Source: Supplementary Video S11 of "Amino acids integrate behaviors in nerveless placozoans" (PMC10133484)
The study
The authors film Trichoplax adhaerens (Grell's strain H1), a small flat animal without neurons or muscles that glides on ventral cilia, and test how amino acids and ATP affect its locomotion and feeding.

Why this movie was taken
It is part of the tests of GABA on locomotion. Several animals in a small glass Petri dish of artificial seawater are filmed from a control period and then after 6 hours in 0.3 mM GABA. There is no fluorescent marker: animals appear bright on a black background under side illumination. Time-lapse, 10X magnification, played at 600X; photos in the study were taken every 10 or 30 s, and which applies here is not stated. No clock or scale bar is seen in the frames supplied. Lines with dots are tracks of animal positions. The caption does not explain the colours; pink is probably control and blue after treatment, as in the companion glycine movie (S12), so a swap of the two files cannot be excluded.

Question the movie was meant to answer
Does the way the animals move differ between the control period and the period in GABA, and if so how?

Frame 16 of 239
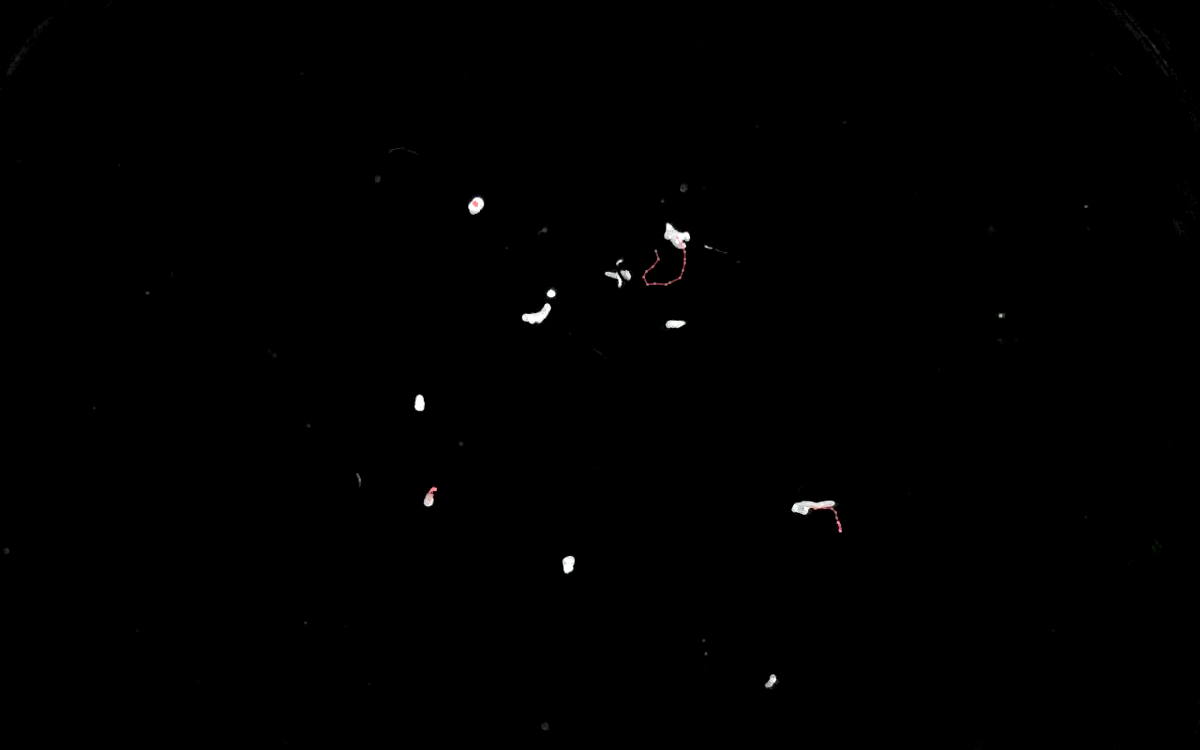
*Trichoplax* is a disc of two epithelia with a fibre-cell layer between them. The ventral epithelium does the travelling: its ciliated cells push against the glass, while gland cells secrete mucus, and other secretory cells release digestive enzymes and peptides. With no neurons or muscles, the animal steers by how well its cilia agree on a direction, and it changes outline as contractile epithelial cells and disagreeing cilia pull on the joined sheet; a role for fibre cells in shape is proposed but unproven [PMC8639732]. Chemical signals between cells probably supply much of the coordination. Placozoan genomes encode many GABA-B-like receptors, so bath GABA could plausibly alter ciliary drive, turning or cell contraction; the experiment tests whether it does.

This is probably the control period, and several tracked animals are coming out of a pause in which they lay broad, pale and still. The upper-left and lower-left ones shrink to about half their spread area and brighten without leaving, so their sheets thicken before they travel. The right-hand one stays pale and lobed at first, then stretches and glides off round a sharp bend. Meanwhile the large upper animal runs a wide, hooked path, so its cilia sustain propulsion while the heading rotates. Several other animals are untracked. This spread is the baseline any GABA effect must exceed.

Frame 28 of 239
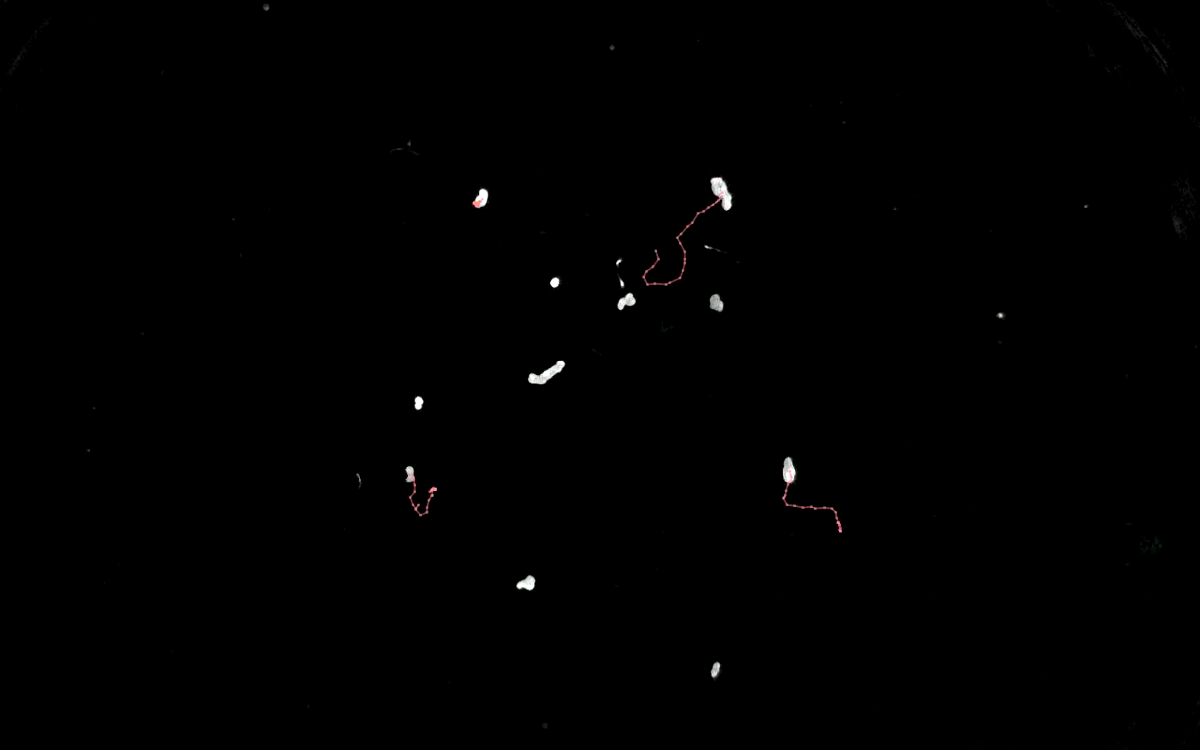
Sustained gliding, turning and pausing are states that individual animals switch between. The small tracked animal that had hardly moved now runs a narrow U, reversing its heading in little more than a body length. Once propulsion returns, the net direction of its cilia can therefore swing quickly. Whether they were beating at cross purposes or stopped during the pause cannot be seen; in feeding pauses the ventral cilia are arrested [PMC4558020]. The other compact tracked animal stays nearly in place.

The animal with the trailing part draws it in, becomes lobed as it turns sharply, then stretches along its new heading. Contractile cells probably gather the body while regions of cilia settle on a common direction, although uneven ciliary pull alone could also distort it. The large upper animal keeps advancing while its lobes extend and retract, so reshaping need not stop travel. A long untracked animal in the centre also sets off, travelling one to two body lengths.

An untracked animal near the large one moves, then stops and becomes broader and dimmer, probably by flattening into a thinner sheet. Such pauses accompany feeding in other work, but no feeding is visible here.

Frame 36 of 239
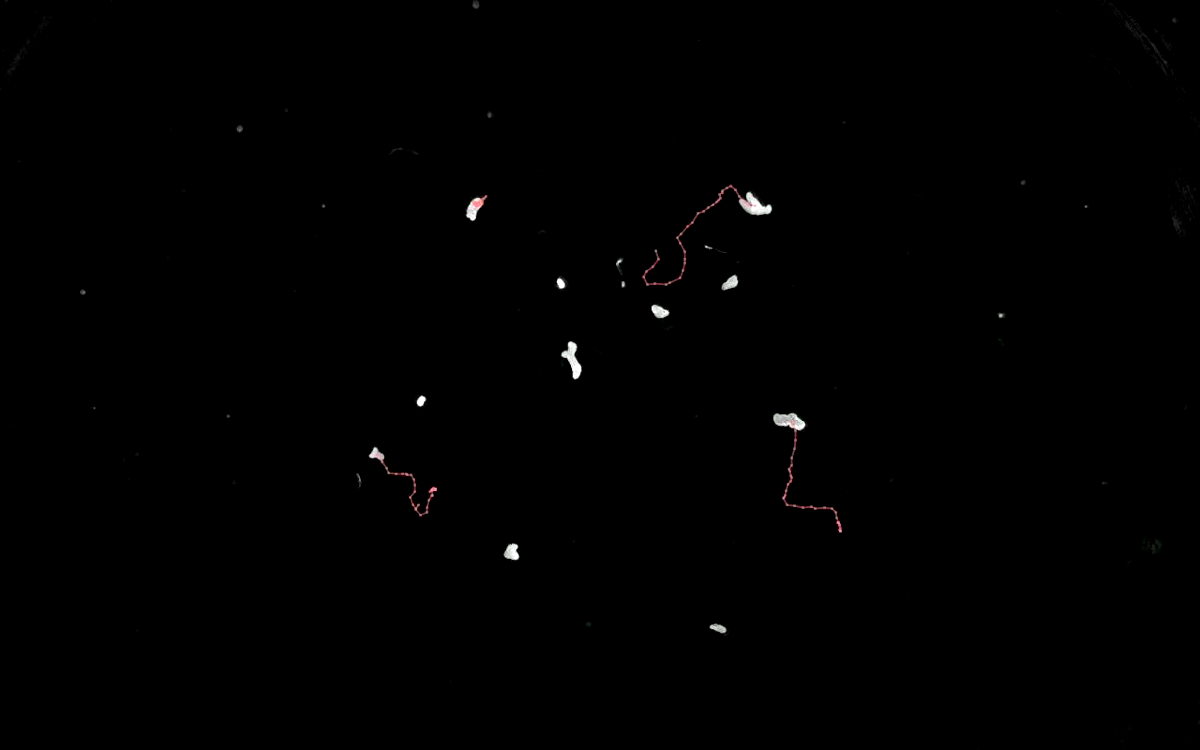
Steering in these animals looks led by one part of the body, with the rest following. The animal to the right first stretches along its path, then its front end bends sideways while the rear still lies on the old line, and it ends crosswise to its track, already broader and paler. Probably the cilia at the leading edge change direction first, and the adherens junctions that join the epithelial cells carry that pull backward. The large upper animal arches at its turning point, where its track points crowd together, then elongates and leaves on a new heading, so it slows while its regions disagree.

The pale, flattened untracked animal stays put at first, then narrows, brightens slightly and moves off. This supports a reversible pause with flattening, as thicker tissue would scatter more light. The long central animal swings around and forks into a Y with little net travel, probably because its ends pull in different directions. The compact upper-left animal only shuffles within about a body length.

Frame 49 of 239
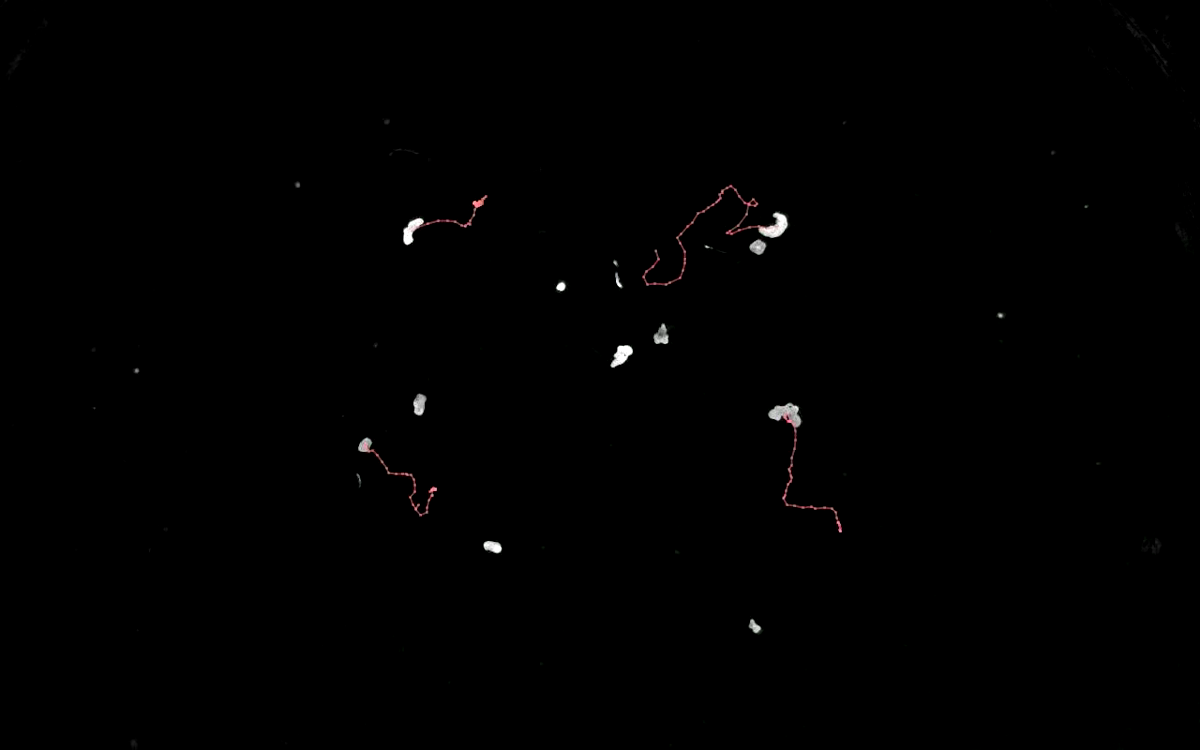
The upper-left tracked animal switches from shuffling to sustained gliding: it lengthens and runs several body lengths before its front curls onto a new heading. Its ventral cilia have probably settled on a shared direction, since it was already making small movements.

The large upper animal turns back without pivoting its whole body. It doubles back from its old heading, stretches into a long strip as the side opposite its advance extends, then draws in the former front and curls. This refines the idea of a leading part: the leader is not fixed, as expected for an animal without a permanent head.

Meanwhile several others stop or slow, becoming broader and paler. The compact animal on the left and the lower-left tracked animal do so first, and the two untracked animals below the large one follow later. The right-hand animal stays in place. Staggered onsets favour separate internal switches over one dish-wide trigger, though local food could contribute.

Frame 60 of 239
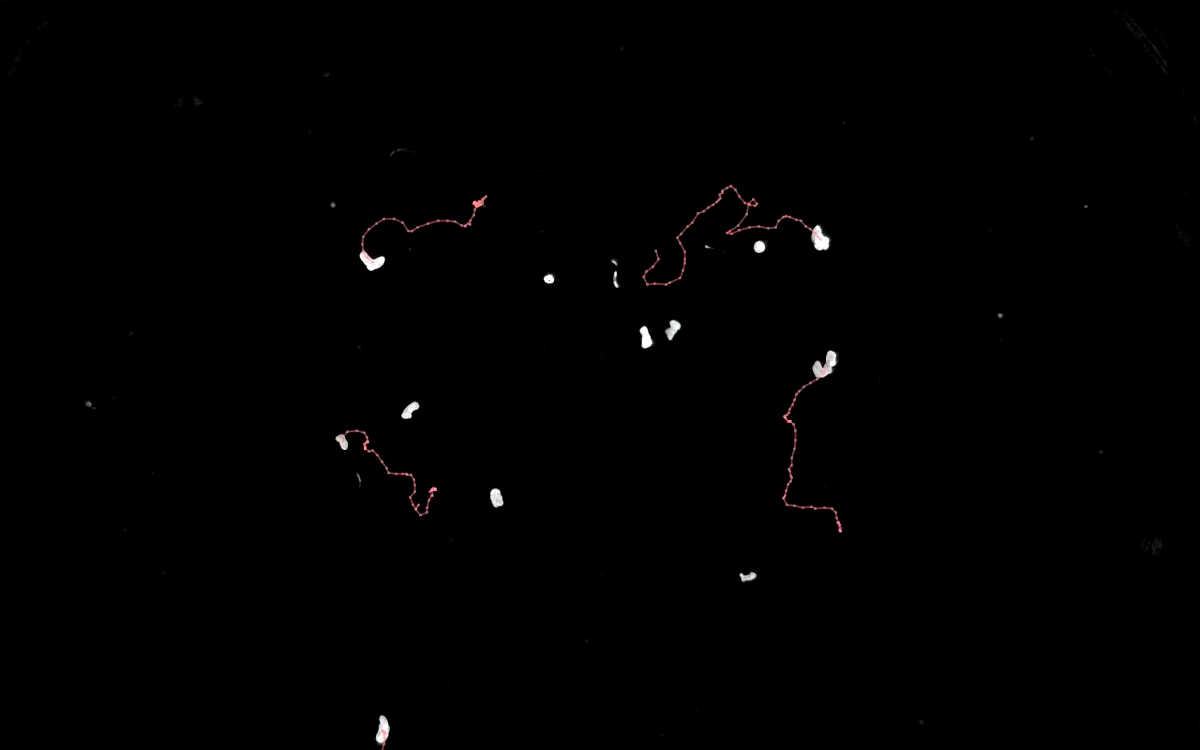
The paused animals recover one by one, and they show that regaining shape and regaining propulsion are separable steps. The pale untracked animal in the centre narrows and glides first, the right-hand animal follows, and the lower-left tracked animal leaves last. Beside the large upper animal, a flattened neighbour shrinks to a bright, compact disc but does not travel. Its contractile epithelial cells have probably gathered the sheet while its cilia still give no net push. Conversely, the lower-left and right-hand animals move while still fairly pale, so paleness is only a rough sign of pausing. Staggered exits again favour internal switching.

The large upper animal spreads into a four-armed cross, then lengthens across its path and advances broadside. Its lobes probably pull in competing directions before one resultant wins. The upper-left animal keeps gliding around a smooth arc, so its cilia stay coordinated while turning. Another tracked animal enters at the lower edge, adding to the sample.

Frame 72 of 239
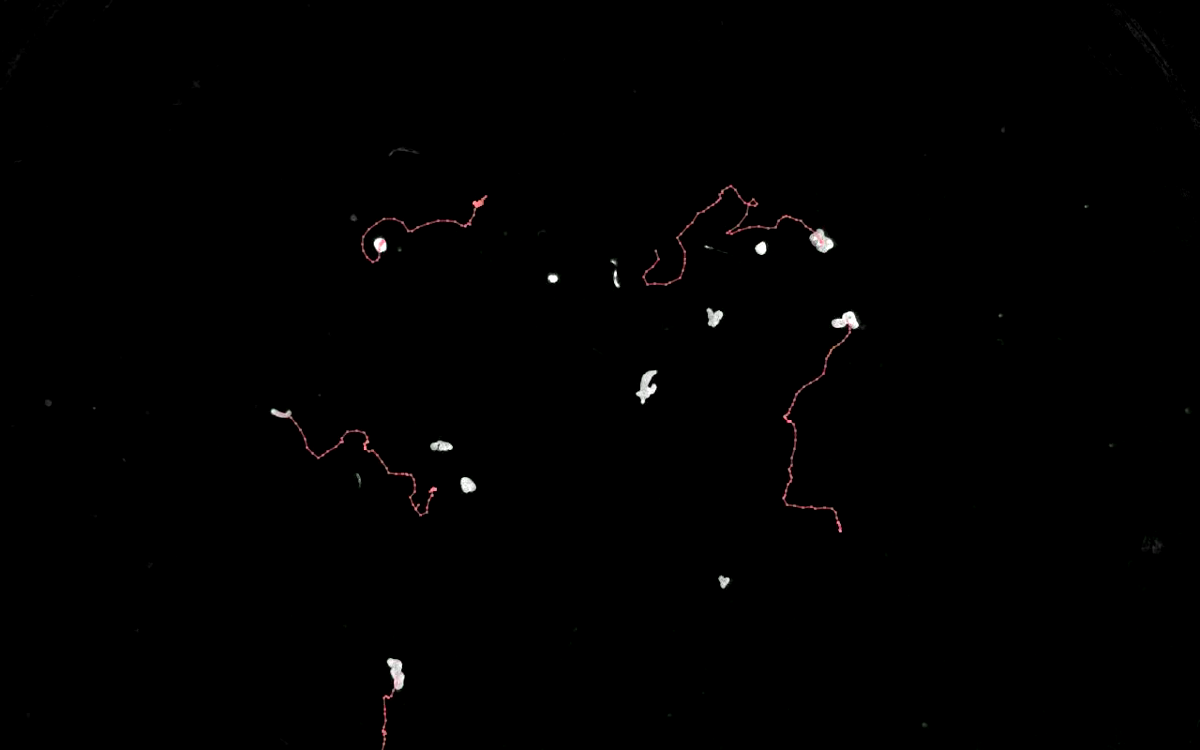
Animals appear to stop travelling in two different ways. The large upper animal halts, then broadens and becomes pale and mottled, probably flattening into a sheet of uneven thickness. Flattening pauses accompany feeding in other work, but no food or digestion is visible here. The upper-left animal instead tightens its arc, draws itself into a bright, compact disc and stays there. Its turning probably left the ciliary forces with little net direction while contractile cells gathered the body. The large animal's neighbour also remains compact and almost stationary, so stopping does not require flattening.

Stretching can likewise occur with little initial travel. One of the central pair lengthens into a thin strip, then bends into a hook and moves away as its neighbour leaves in another direction. Its ends were probably pulling apart; the animals come close, but contact is unclear.

The right-hand animal brightens as it glides on, and the lower-left one turns sharply and advances as a crescent, completing their recoveries. The newcomer gathers, turns crosswise and then resumes its course.

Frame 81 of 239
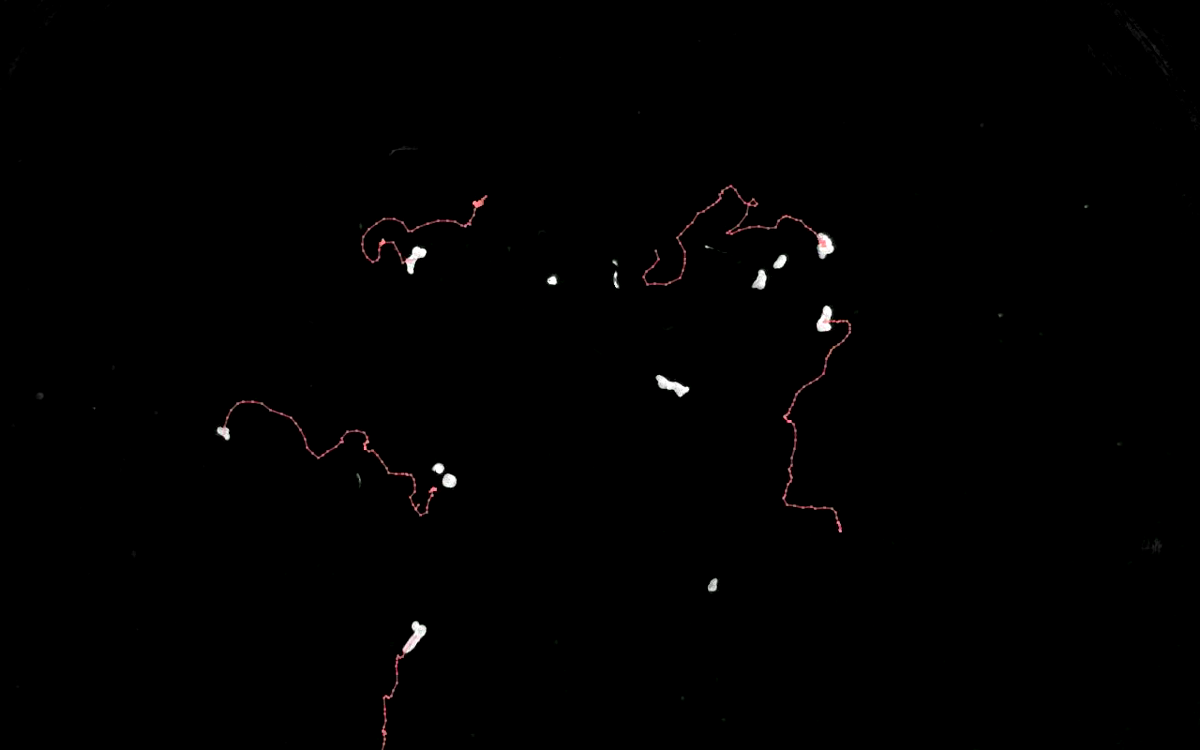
Rounding up proves to be a reversible pause, like flattening. The upper-left animal holds its compact disc, then lengthens into a crescent and glides off, probably as its cilia regain a common direction. The large upper animal shrinks from its pale, mottled sheet to a brighter, smaller body without leaving, so shape again recovers before propulsion.

The hooked central animal curls until its ends meet around a small gap, which closes as it becomes compact; it then stretches into a strip on a new axis. Its tissue probably folded and reopened, since no lasting fusion appears.

Left of centre, one animal glides up to its neighbour until they touch or nearly touch, then both separate slightly and round up. Contact or secreted peptides might trigger contraction, but one encounter cannot exclude coincidence. Elsewhere, the large animal's neighbour begins to move as another approaches, so proximity does not always stop travel.

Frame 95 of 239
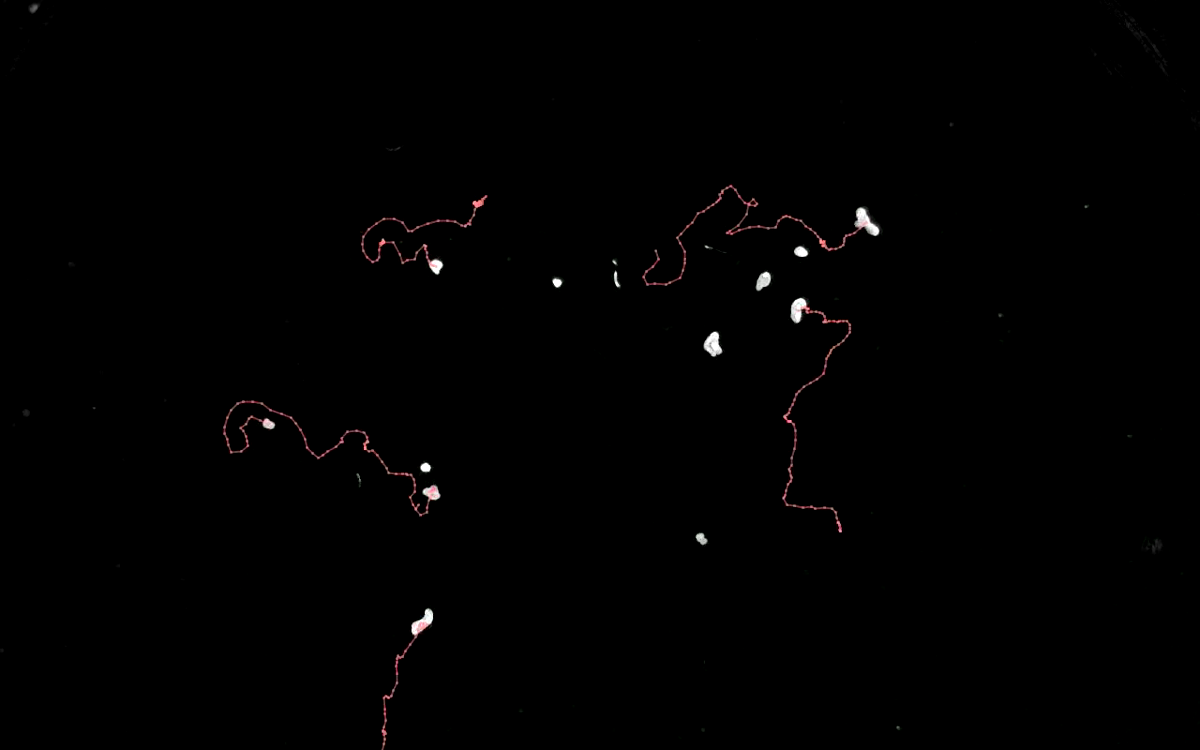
Body size may affect how well the ventral cilia agree on a heading. The large upper animal regains propulsion, but leaves as a four-lobed cross that resolves to three arms, so its regions probably still pull in different directions. The large central animal swings, forks into a Y and gathers itself with only modest net travel, and the right-hand one arches and folds while creeping forward. The smaller lower-left animal stays compact through a tight hook inside its old path. Other work finds weaker coordination in larger *Trichoplax* [PMC10089153], which fits, though this sample is small.

The animal that entered from the lower edge rounds up, then lengthens again, so a compact pause can be brief. The left-of-centre pair touch once more and part, and both become compact. Later the larger makes a short run to the other side of its neighbour and stalls, gathered, just short of it. Contact or secreted signals could therefore still promote gathering, although these two animals pause often in any case. The upper-left animal also stops, rounding up at the end of its path. One of the large animal's former neighbours pales and broadens in place, then partly recovers.

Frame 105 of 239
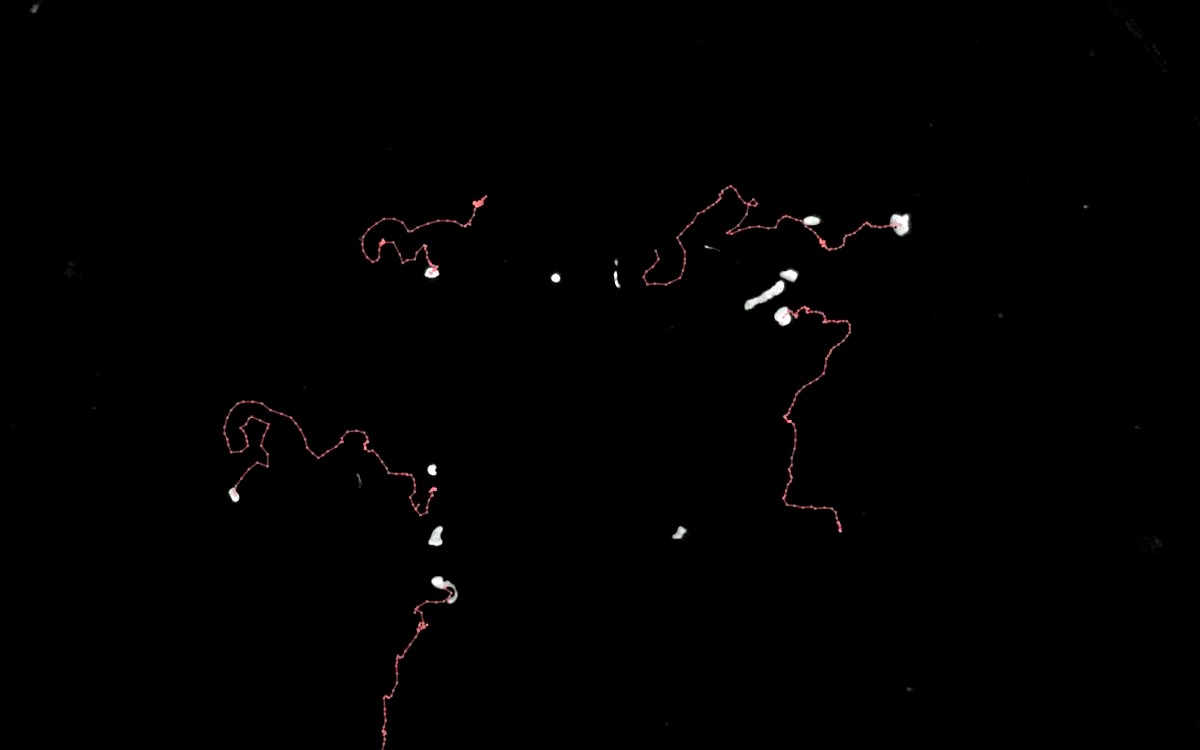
The animal that entered from the lower edge now shows steering spreading through its body. It forks as its regions probably disagree, pulls into a strip crossing its old path, then curls back: a thick, bright end leads while a thin, pale tail still lies around the bend. The leading cilia probably haul the sheet faster than the rear follows, and the tissue stretches because its cells stay joined.

Near the right-hand animal, a large untracked one also starts lobed but settles into a long strip and glides between two neighbours, so large size does not prevent coordinated travel; this weakens the size idea in the last note. The small neighbour ahead of it first rounds and brightens, then moves off, while the right-hand animal gathers into a near-disc. Contact or secreted signals could contribute, but the opposite responses argue against one fixed reaction.

The lower-left animal takes a sharp corner and runs out of its loop. The upper-left animal stays compact and nearly stationary, so switching remains individual.

